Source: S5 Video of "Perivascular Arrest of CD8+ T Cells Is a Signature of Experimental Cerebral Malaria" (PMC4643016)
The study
The authors use two-photon microscopy through the thinned skull of living, anaesthetised mice to film T cells in the meninges during infection with Plasmodium berghei ANKA, a strain that causes experimental cerebral malaria, or P. berghei NK65, which does not.

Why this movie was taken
It is a second example of the P. berghei ANKA condition, to be compared with movies of NK65-infected mice. The mouse is an hCD2-DsRed C57BL/6 reporter, day 7 after infection. Red: DsRed T cells (in infected brains mostly CD8+). Green: GFP-expressing parasitised red blood cells. Cyan: blood vessels, labelled by intravenously injected Qtracker quantum dots. Single panel; each frame is a maximum intensity projection of a stack (about 30 µm deep, 2 µm steps), so depth is flattened. The printed clock runs from 0 to 18 min 47 s; the caption says 17 min. Scale bar 50 µm.

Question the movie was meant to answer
Where are the T cells relative to the blood vessels, and how, if at all, do they move over the recording?

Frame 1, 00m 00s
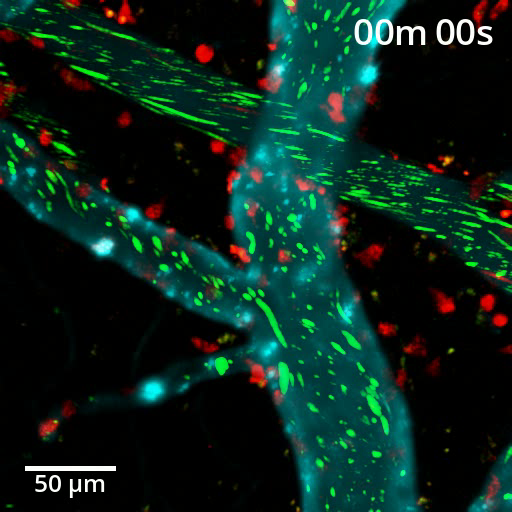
The meninges carry venules and arterioles in a thin connective layer over the brain, where T cells can adhere to endothelium, cross the vessel wall, and search the tissue for antigen. In cerebral malaria caused by P. berghei ANKA, CD8+ T cells are known from other work to be essential for disease, probably by recognising parasite antigen presented on vascular or perivascular cells. The recording asks whether T cells sit in, on or away from vessels, and whether they crawl or arrest.

On day 7 the infection and the T cell response are both established. GFP-expressing parasitised red cells fill the Qtracker-labelled lumens, so these vessels are perfused. The crossing vessel carries them as long parallel streaks, consistent with fast flow, although scan direction also affects streak length. DsRed T cells cluster along the wide branching vessel, probably a venule, especially around its crossing and branch points. Others lie clearly outside the vessels, some round and some irregular or angular, a shape suggesting motility without proving it. T cells overlying a lumen could be inside it or on its outer wall, because the projection flattens depth. Brilliant Qtracker-laden spots at the walls are probably phagocytes that took up the dots. No movement can be judged yet.

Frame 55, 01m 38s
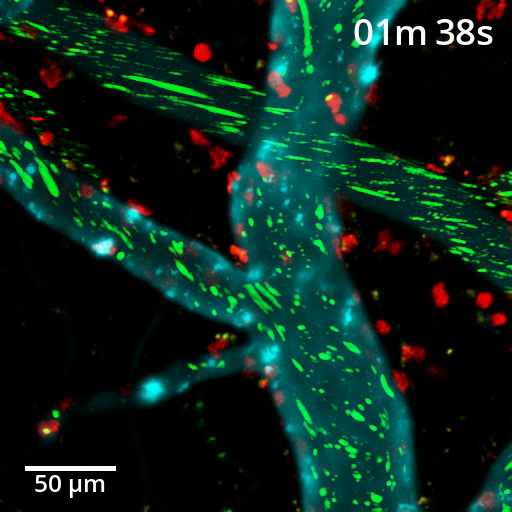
Within under two minutes, the T cells separate into crawling and holding populations. Two cells beside the vessel crossing shift about 10 µm away from the wide venule's wall, one changing from round to lobed. Another cell in the tissue to the far side of that venule moves a similar distance. That is roughly 6–7 µm/min, a pace typical of amoeboid T cell migration and probably driven by actin-based protrusion.

Several wall-associated cells stay put, including one in the angle where the side branch joins. That one also carries steady signal in the GFP channel, so an autofluorescent phagocyte, or a T cell lying on one, is possible. The T cell overlying the upper lumen stays while a second lobe stands out below it, either a stretched cell or two neighbours. Some round tissue cells barely move, so being outside a vessel does not guarantee motility.

Most parasitised red cells stream past and are replaced from frame to frame, so brief GFP overlaps with T cells are not evidence of antigen recognition. One does stop: from 00m 56s a red-cell-sized GFP body sits at the side branch's wall beside a Qtracker-laden phagocyte and is still there at 01m 38s, which fits adhesion to endothelium or to the phagocyte.

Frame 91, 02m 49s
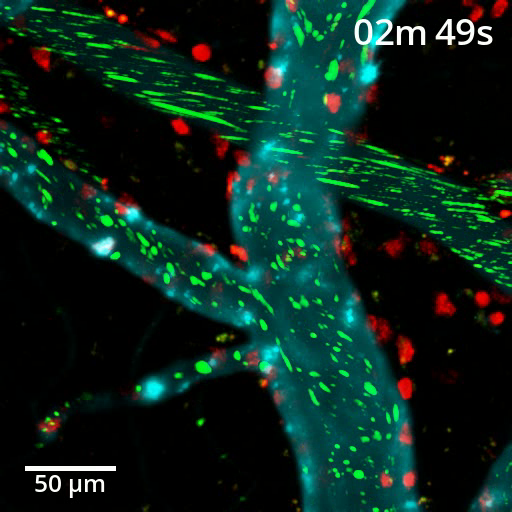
The split between crawling and holding cells persists, and some crawlers now keep a direction. The leading T cell of the pair beside the crossing continues away from the wide venule, covering about 11 µm along the crossing vessel's edge (roughly 9 µm/min), while its partner stretches and moves less. Another tissue T cell travels a similar distance toward that vessel. Such steady travel suggests sustained polarity, perhaps guided by perivascular matrix or chemokine, though the frames cannot identify the cue.

The two-lobed profile over the upper lumen proves to be two T cells: the lower one separates by 01m 52s and crawls toward the venule's far wall, dimming as it goes, while the compact upper one holds. More T cells appear along the wide venule's lower wall. They may be crawling into view or newly adhering from blood; crossing of the wall is not resolved. The cell in the branch angle and several round tissue cells hold position, so stopping is selective.

Parasitised red cells also stop selectively. The one beside the side branch's phagocyte stays, and from 01m 52s a second holds beside the Qtracker-laden body in the thin branch. Red cells elsewhere keep flowing, so these vessels are not blocked.

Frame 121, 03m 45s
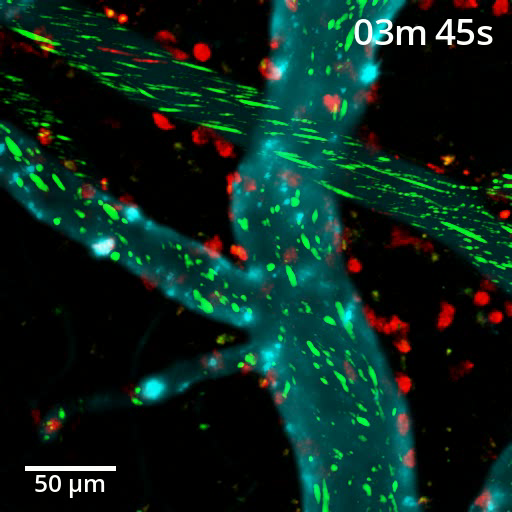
Crawling beside the crossing vessel now looks like shared directional travel: the leading T cell covers another 10 µm or so away from the wide venule in just under a minute, and two followers advance 10–12 µm along the same edge. A shared perivascular track or chemokine cue could explain this file; independent crawling in a confined space would look similar.

On the venule's far side, a T cell stretches from the wall toward its neighbours, and another now stands rounded and separate from the wall. Both fit movement outside the vessel, but neither shows crossing. Two cells lower on that wall shift along it by about 6–12 µm, so wall association does not always mean arrest. The branch-angle and round tissue cells hold, while the cell over the upper lumen changes shape in place.

A long DsRed streak appears briefly within the venule and others in the crossing vessel, probably T cells carried by blood without arresting.

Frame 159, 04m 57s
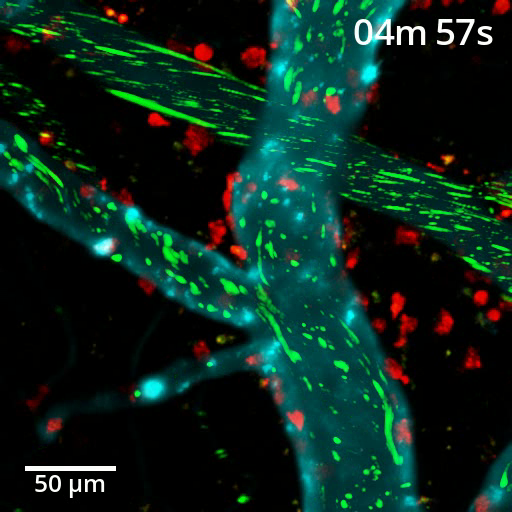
Crawling beside the crossing vessel becomes stop-and-go: the leading T cell advances only about 3 µm in 72 s and takes a teardrop shape, its narrow end trailing like a uropod. The rear follower keeps coming and merges in outline with the other, probably through contact or overlap in depth. This weakens the idea of one steady directional file and fits intermittent motility.

Elsewhere, T cells move off vessel walls. One beside the upper venule shifts about 10 µm away from it, one leaves the side branch's wall for the branch angle, and another moves clear of the thin branch. They are probably crawling on the outer surface, since no passage through the wall is resolved. On the far side, the T cell cluster loosens into separate cells.

A T cell that appears at the lower venule's near wall by about 04m 13s also moves, creeping some 11 µm along the wall in 43 s (about 15 µm/min) while red cells pass. That is far slower than the blood, so it is probably crawling on the wall's inner or outer face, after fresh adhesion or arrival from another depth. The cell in the branch angle still holds.

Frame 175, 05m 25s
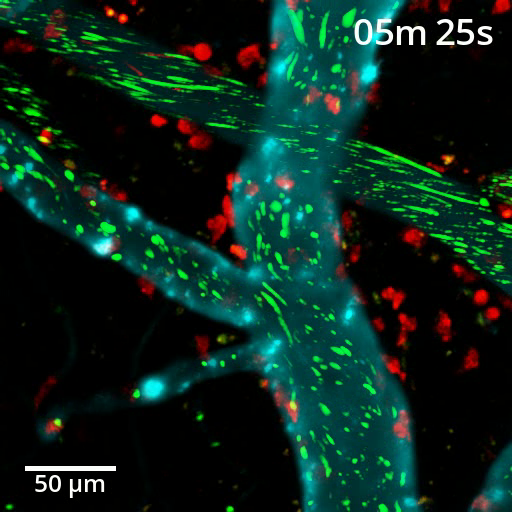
T cells crowded together now separate, while anchored neighbours stay put. The merged shape beside the crossing vessel was two cells. It stretches toward the leader, then splits, leaving one T cell about 6–7 µm nearer the leader and the other almost in place. The leader holds position and rounds up, losing its teardrop shape. A pause with lost polarity would explain this, although a turn in depth could look the same.

Along the wide venule's wall above the side branch, a long T cell outline divides as its lower part slides about 7 µm toward the branch angle in 28 s, while the upper part stays. That probably means two adjacent cells, one crawling along the wall; whether it is inside or outside remains unresolved. The compact T cell in that angle still holds.

On the venule's far side, some T cells change shape or shift 4–5 µm, while the two round neighbours farther out do not move. Thin DsRed streaks in the crossing vessel again suggest T cells passing in fast blood without arresting.

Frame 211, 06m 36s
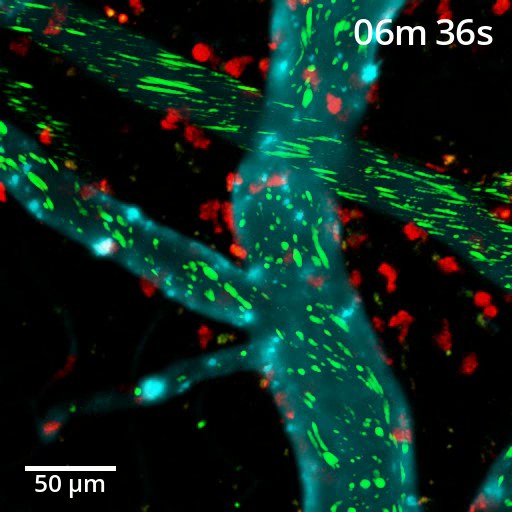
T cells now reverse and turn back on their neighbours, so the crawling looks more like local search than steady migration. Beside the crossing vessel, the former leader backs up about 5 µm while the middle cell closes in, until their outlines touch; the rear cell hardly moves. Contact is plausible, but overlap in depth could look the same. On the wide venule's wall above the side branch, the outer cell turns back from the branch angle by roughly 8 µm, as its neighbour stretches down the wall past it.

The fastest crawler is an elongated T cell beyond the thin branch, covering about 18 µm (around 15 µm/min) along a faint fine vessel, perhaps guided by it. Over the upper lumen, one T cell creeps about 8–10 µm along the venule while its compact neighbour holds. That is far slower than the red cells, so it is probably crawling on the wall's inner or outer face. The branch-angle cell and the round far-side pair still hold.

The parasitised red cell held beside the side branch's phagocyte since 00m 56s is gone between 06m 07s and 06m 22s. It was visible and intact-looking until then, so release into flow after about five minutes is likelier than gradual uptake.

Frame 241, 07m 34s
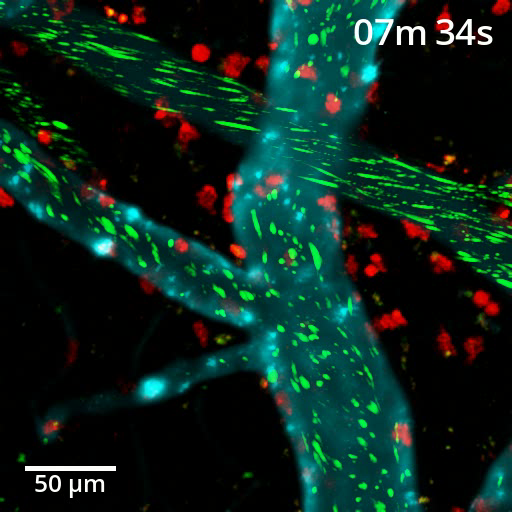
New T cells probably arrest while others keep searching. In the side branch, a round T cell appears over the lumen by 06m 51s and stays in place through 07m 34s while parasitised red cells change around it, which fits firm adhesion from blood, although arrival in depth from the outer wall is possible. Another becomes distinct on the wide venule's far wall just below the crossing by 07m 05s and remains. In contrast, a round T cell in the venule near the branch junction shows only at 07m 20s, so it was probably carried onward. The parasitised red cell held in the thin branch since 01m 52s is last seen at 06m 36s, probably released, so red-cell adhesion is temporary too.

Outside the vessels, crawling stays locally varied. On the far side, one T cell moves about 10 µm back toward the venule and changes from elongated to lobed, while another stretches toward the wall. The touching cells beside the crossing vessel separate and both move about 5 µm away from the venule again, so their contact was brief. The crawler on the fine vessel continues about 10 µm along it. The compact branch-angle cell and the round far-side pair still hold.

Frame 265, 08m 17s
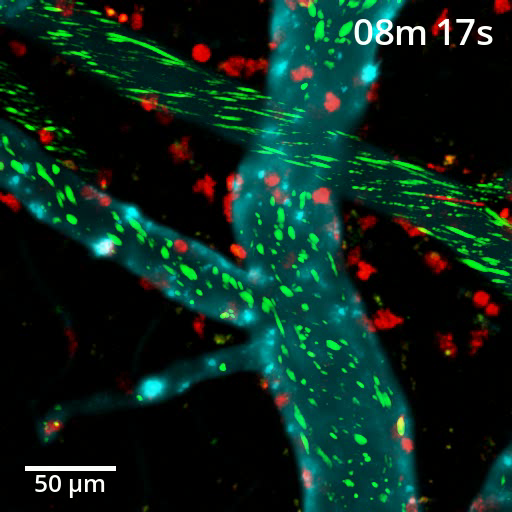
T cells beside the crossing vessel now part ways, which further weakens the idea of one shared track. The front cell moves about 8 µm farther from the venule along that vessel, leaving a dimmer cell or a trailing part of itself behind, while the middle cell turns off the edge and crawls about 10 µm into the tissue between vessels, mostly after 07m 49s. On the vessel's opposite edge, a T cell stretches toward a neighbour at the venule until their outlines meet; contact or overlap in depth would look alike.

Two recently appeared T cells pass a longer test of adhesion. The side-branch cell has not moved since 06m 51s, and the one below the crossing stays on the venule but rounds up and shifts 4–5 µm, suggesting slow crawling rather than rigid arrest. Meanwhile DsRed streaks still pass through the crossing vessel, so cells are stopping selectively.

The fine-vessel crawler slows to about 5 µm in 43 s. The branch-angle cell and round far-side pair still hold.

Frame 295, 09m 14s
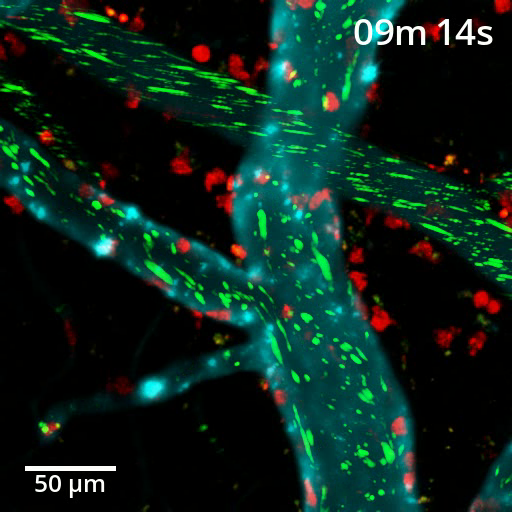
T cells in contact with the venule now change polarity and crawl, so their adhesion is dynamic. The recently appeared cell below the crossing goes from round to a slanted, elongated form almost in place, while a dimmer neighbour creeps about 9 µm toward it across the venule's width. Over the upper lumen, the mobile cell shifts some 7 µm toward the wall as its compact neighbour holds. Movement across the vessel axis fits active crawling better than dragging by flow, although the wall face is unresolved.

Beside the crossing vessel, the front cell travels another 9–10 µm away from the venule; the dim cell it left stays behind, favouring two separate cells. Another tissue cell returns about 7 µm and touches the venule's wall cells. On the far side, two cells move 7–10 µm toward the venule, so there is no common direction. The T cells meeting on the crossing vessel's opposite edge separate again.

The side-branch and branch-angle cells and the round far-side pair still hold.

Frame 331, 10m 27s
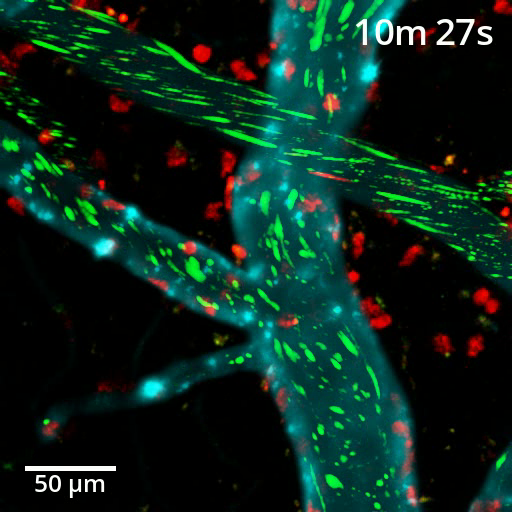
Adherent T cells go on exchanging neighbours at the venule wall. Below the crossing, the dim cell reaches its elongated neighbour by 09m 29s, and by 09m 44s their two outlines have become one irregular cell-sized shape. Contact with overlap in depth would explain this, as would one cell leaving the imaged volume.

Just outside the near wall, one T cell stretches along the vessel while another peels off some 7 µm into the tissue. The cell that had joined them moves about 11 µm along the wall toward the crossing vessel. Touching another T cell therefore does not trap these cells.

The side-branch cell creeps about 4 µm toward the venule, so its adhesion, which looked fixed, permits slow crawling. A T cell at the branch junction, clear since 09m 14s, likewise shifts only about 6 µm as red cells pass, changing from compact to elongated. The front cell gains another 8–9 µm along the crossing vessel. The fine-vessel crawler advances about 5 µm by 10m 13s, then dims by 10m 27s, perhaps into another depth or along the lumen.

The branch-angle cell, the upper-lumen cell and the round far-side pair hold, while brief DsRed streaks again suggest T cells passing without arresting.

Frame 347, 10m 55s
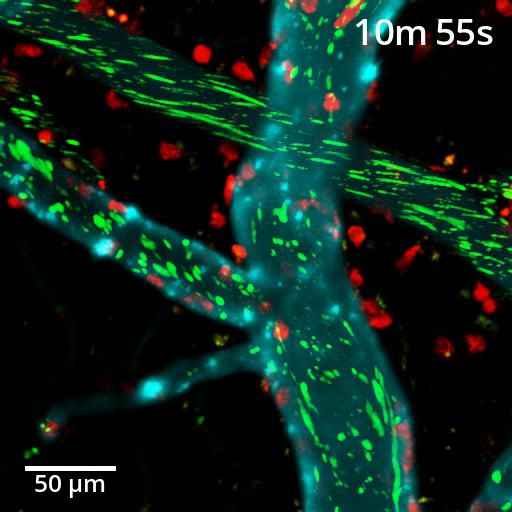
Adhesion to vessel wall proves reversible. The side-branch T cell, held since 06m 51s, creeps another few µm toward the venule by 10m 41s and is gone from that spot by 10m 55s. Crawling is unlikely to clear it that quickly, so it probably detached into flow, although movement out of the imaged depth is possible. The T cell now nearby is probably a different one: a dimmer cell nearer the venule had been creeping toward that place, about 8 µm in these 28 s. At the branch junction, the elongated T cell rounds up and creeps some 7 µm farther into the venule while red cells overlap it briefly, which fits a cell crawling on the wall rather than a new arrival.

Below the crossing, the irregular merged shape draws out into a thin arc toward the far wall, fitting a cell spreading along the vessel or two cells separating.

Outside, T cells by the near wall and on the far side shift about 5 µm, and one rounds up. The front cell slows to about 3 µm. The branch-angle cell, the upper-lumen cell and the round far-side pair hold, while long DsRed profiles pass briefly through the side branch.

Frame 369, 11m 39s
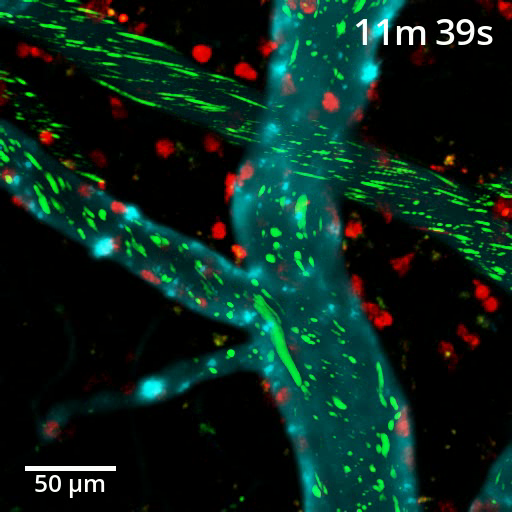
Adhesion at the branch junction again proves temporary. The round T cell there, followed in slow movement since 09m 14s, stays through 11m 09s but is gone from that spot by 11m 24s, when only a dimmer profile lies slightly farther along. After about two minutes of holding and creeping it was probably released into flow, although a shift in depth could look the same. Below the crossing, the arc-shaped profile persists at 11m 09s, then shortens until DsRed remains mainly at the far wall. That fits a T cell pulling its rear in after reaching the wall, or one of two cells leaving. Over the upper lumen, the mobile cell at the near wall slides about 7 µm along it and dims, while its compact neighbour holds.

Outside, a T cell nearest the venule crawls about 10 µm away from it beside the crossing vessel, while another slides some 6 µm toward the branch angle and rounds up. On the far side, one cell changes from elongated to angular and another from round to lobed, fitting local probing with little displacement. The branch-angle cell and the round far-side pair hold, even as DsRed streaks pass through the crossing vessel.

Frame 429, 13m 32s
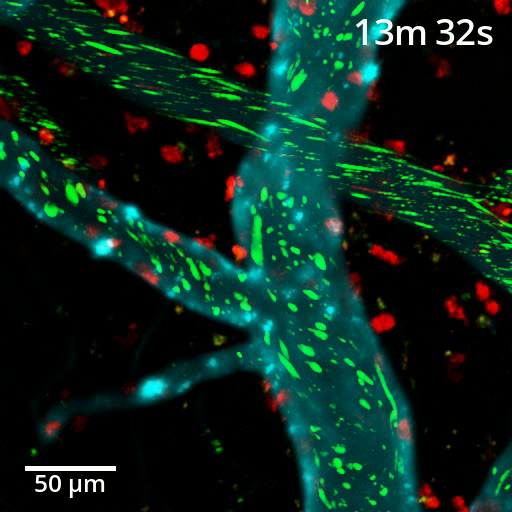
T cells outside the venule can also return to its wall. Below the crossing, a bright T cell that stood just outside the far wall crawls roughly 10 µm to it and presses against a dim DsRed profile there by 12m 35s. Their outlines then merge, and by 13m 32s only one paler, rounded profile remains, overlapping the Qtracker signal. The outside cell may have crawled over or under the vessel, joined its neighbour, or left the imaged depth. Re-entry into the lumen is possible, but the projection cannot show it.

Over the upper lumen, the long-followed mobile cell creeps on along the near wall, dims and is lost by about 13m 03s, probably into another depth. At the opposite, far wall a different T cell becomes distinct by 13m 18s.

Farther out, a triangular T cell keeps its position until about 12m 49s, then elongates and moves about 10 µm toward the venule, fitting a polarity switch after a pause. The lobed profile lower on that wall rounds into a compact body and then holds. Beside the crossing vessel, the front cell probably turns back, since a lobed cell now lies about 13 µm nearer the venule.

The branch-angle cell, compact upper-lumen cell and round far-side pair still hold while red cells flow past.

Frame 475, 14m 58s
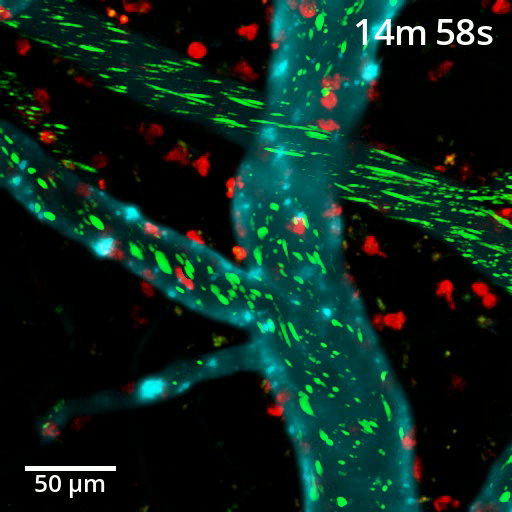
T cells now gather over the venule near its crossing, by crawling rather than passive carriage. Two of them come from the far wall. Above the crossing, the T cell that became distinct there by 13m 18s crawls about 13 µm across the vessel until it touches the compact upper-lumen cell, which still holds; it is not the mobile cell that earlier faded at the near wall. A second, dim at the far wall, probably creeps some 15 µm to settle just below them (about 11 µm/min). Lower down, a T cell emerges over the lumen from about 14m 15s and is still there at 14m 58s; it could be newly adherent or moving into depth.

The paler profile below the crossing resolves into a T cell that moves about 8 µm up the wall, leaving a Qtracker-rich spot behind. Its pallor was therefore overlap, not evidence of re-entry.

Outside, the former front cell continues 10 µm back toward the venule, while another cell leaves the crossing vessel's edge for its neighbour. On the far side, cells move both toward and away from the wall. The branch-angle cell and round pair still essentially hold.

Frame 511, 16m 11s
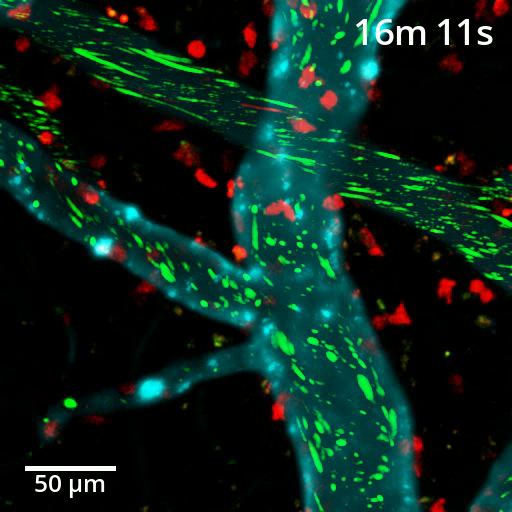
T cells that had gathered over the venule disperse again by active crawling, so their contact was brief. Above the crossing, the mobile cell and the one that had settled below the compact cell each creep about 14 µm across the vessel, away from the far wall, in gradual steps (roughly 12 µm/min), while the compact cell holds. The T cell that emerged lower down shifts about 12 µm, changing from round to lobed and then stretched. Its persistence and slow shape changes as red cells flow past suggest adhesion to the wall, inner or outer. Brief GFP overlaps fit passing red cells.

By contrast, DsRed profiles in the side branch and near the junction vanish between frames, probably T cells carried onward.

Beside the crossing vessel, two tissue cells elongate and move 7–10 µm toward the venule. A T cell on the side branch's wall dwindles after 15m 42s, probably leaving the imaged depth. The branch-angle cell and round far-side pair still hold.

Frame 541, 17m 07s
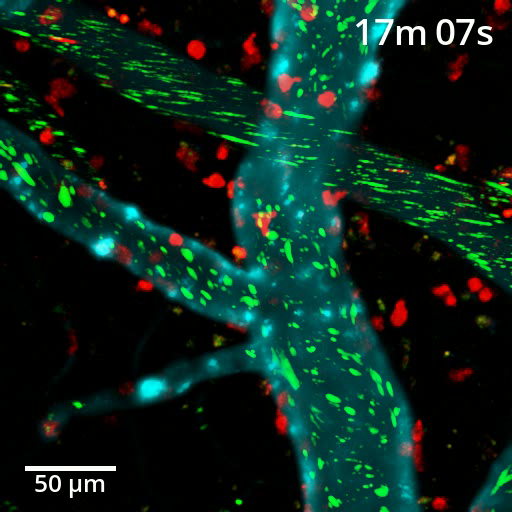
T cells associated with the venule keep crawling across its width toward the near wall, extending the dispersal. Above the crossing, the mobile cell extends short protrusions and shifts about 12 µm, while the cell that had settled below the compact cell speeds up after 16m 24s and travels some 18 µm to the wall (nearly 20 µm/min overall). Their compact neighbour holds. Below the crossing, the recently emerged cell shortens, then becomes angular as it moves another 11 µm the same way; its GFP overlap at 17m 07s fits passing red cells. Movement across the flow axis supports active crawling, though whether inside or outside the lumen stays unresolved.

Outside, one T cell moves about 6 µm toward the near wall as another brightens beside it from 16m 39s, probably entering the imaged depth. An elongated T cell brightens at the far end of the fine vessel and advances about 12 µm along it toward the thin branch, opposite to the earlier crawler. The route is used in both directions, so it guides movement without fixing its sense; the same cell returning is possible. The round cell newly visible in the side branch cannot yet be called adherent. The branch-angle cell still holds.

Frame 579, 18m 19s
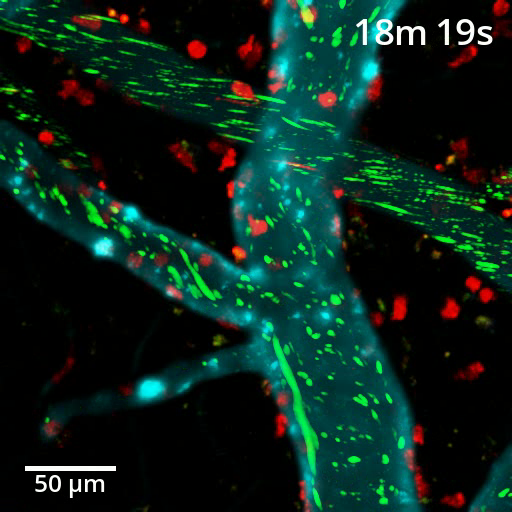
A T cell that had crept across the venule now crawls off its wall and continues over the crossing vessel, about 20 µm in 72 s, elongating as it goes. It keeps moving past the venule's edge without stopping, so it was probably on the outer surface; passage through the wall is not seen. The other mobile cell reaches the near wall and becomes lobed, while its compact neighbour holds. Below the crossing, the emerged cell changes shape but nearly stops, so crawling there is intermittent.

The round side-branch cell probably adheres weakly: it creeps about 8 µm toward the venule by 17m 49s, then a dimmer profile lies some 12 µm farther on. That is slow beside the red cells, if it is the same cell. A long GFP streak at the venule's near wall is probably parasitised red cells blurred by flow.

Outside, one T cell crawls about 14 µm to touch its neighbour, and the fine-vessel crawler advances similarly. The branch-angle cell and round far-side pair still hold.

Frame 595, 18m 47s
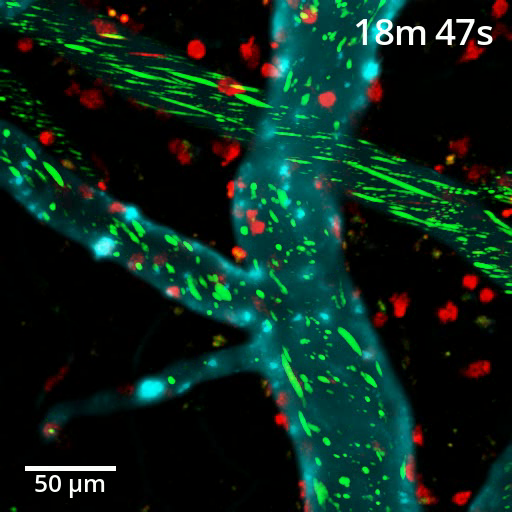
The recording ends with T cells both inside and outside the vessel outlines, still mixing crawling, holding and brief arrest. The cell that left the venule continues about 6 µm along the crossing vessel, while an elongated T cell there crawls some 11 µm toward it. Opposite headings on one vessel argue against a single directional cue. At the venule's near wall, the mobile cell rounds up and shifts about 6 µm; its compact neighbour holds. The emerged cell below the crossing pushes out a second lobe almost in place.

Inside the side branch, the dim T cell nearest the venule remains at 18m 33s but is gone by 18m 47s, probably released into flow, while two upstream persist. Passing parasitised red cells and a DsRed streak indicate continuing flow.

The branch-angle cell and round far-side pair still hold. Overall, T cells are mainly perivascular or wall-associated, with selective arrest and intermittent local search; whether antigen causes the stops is untested here.

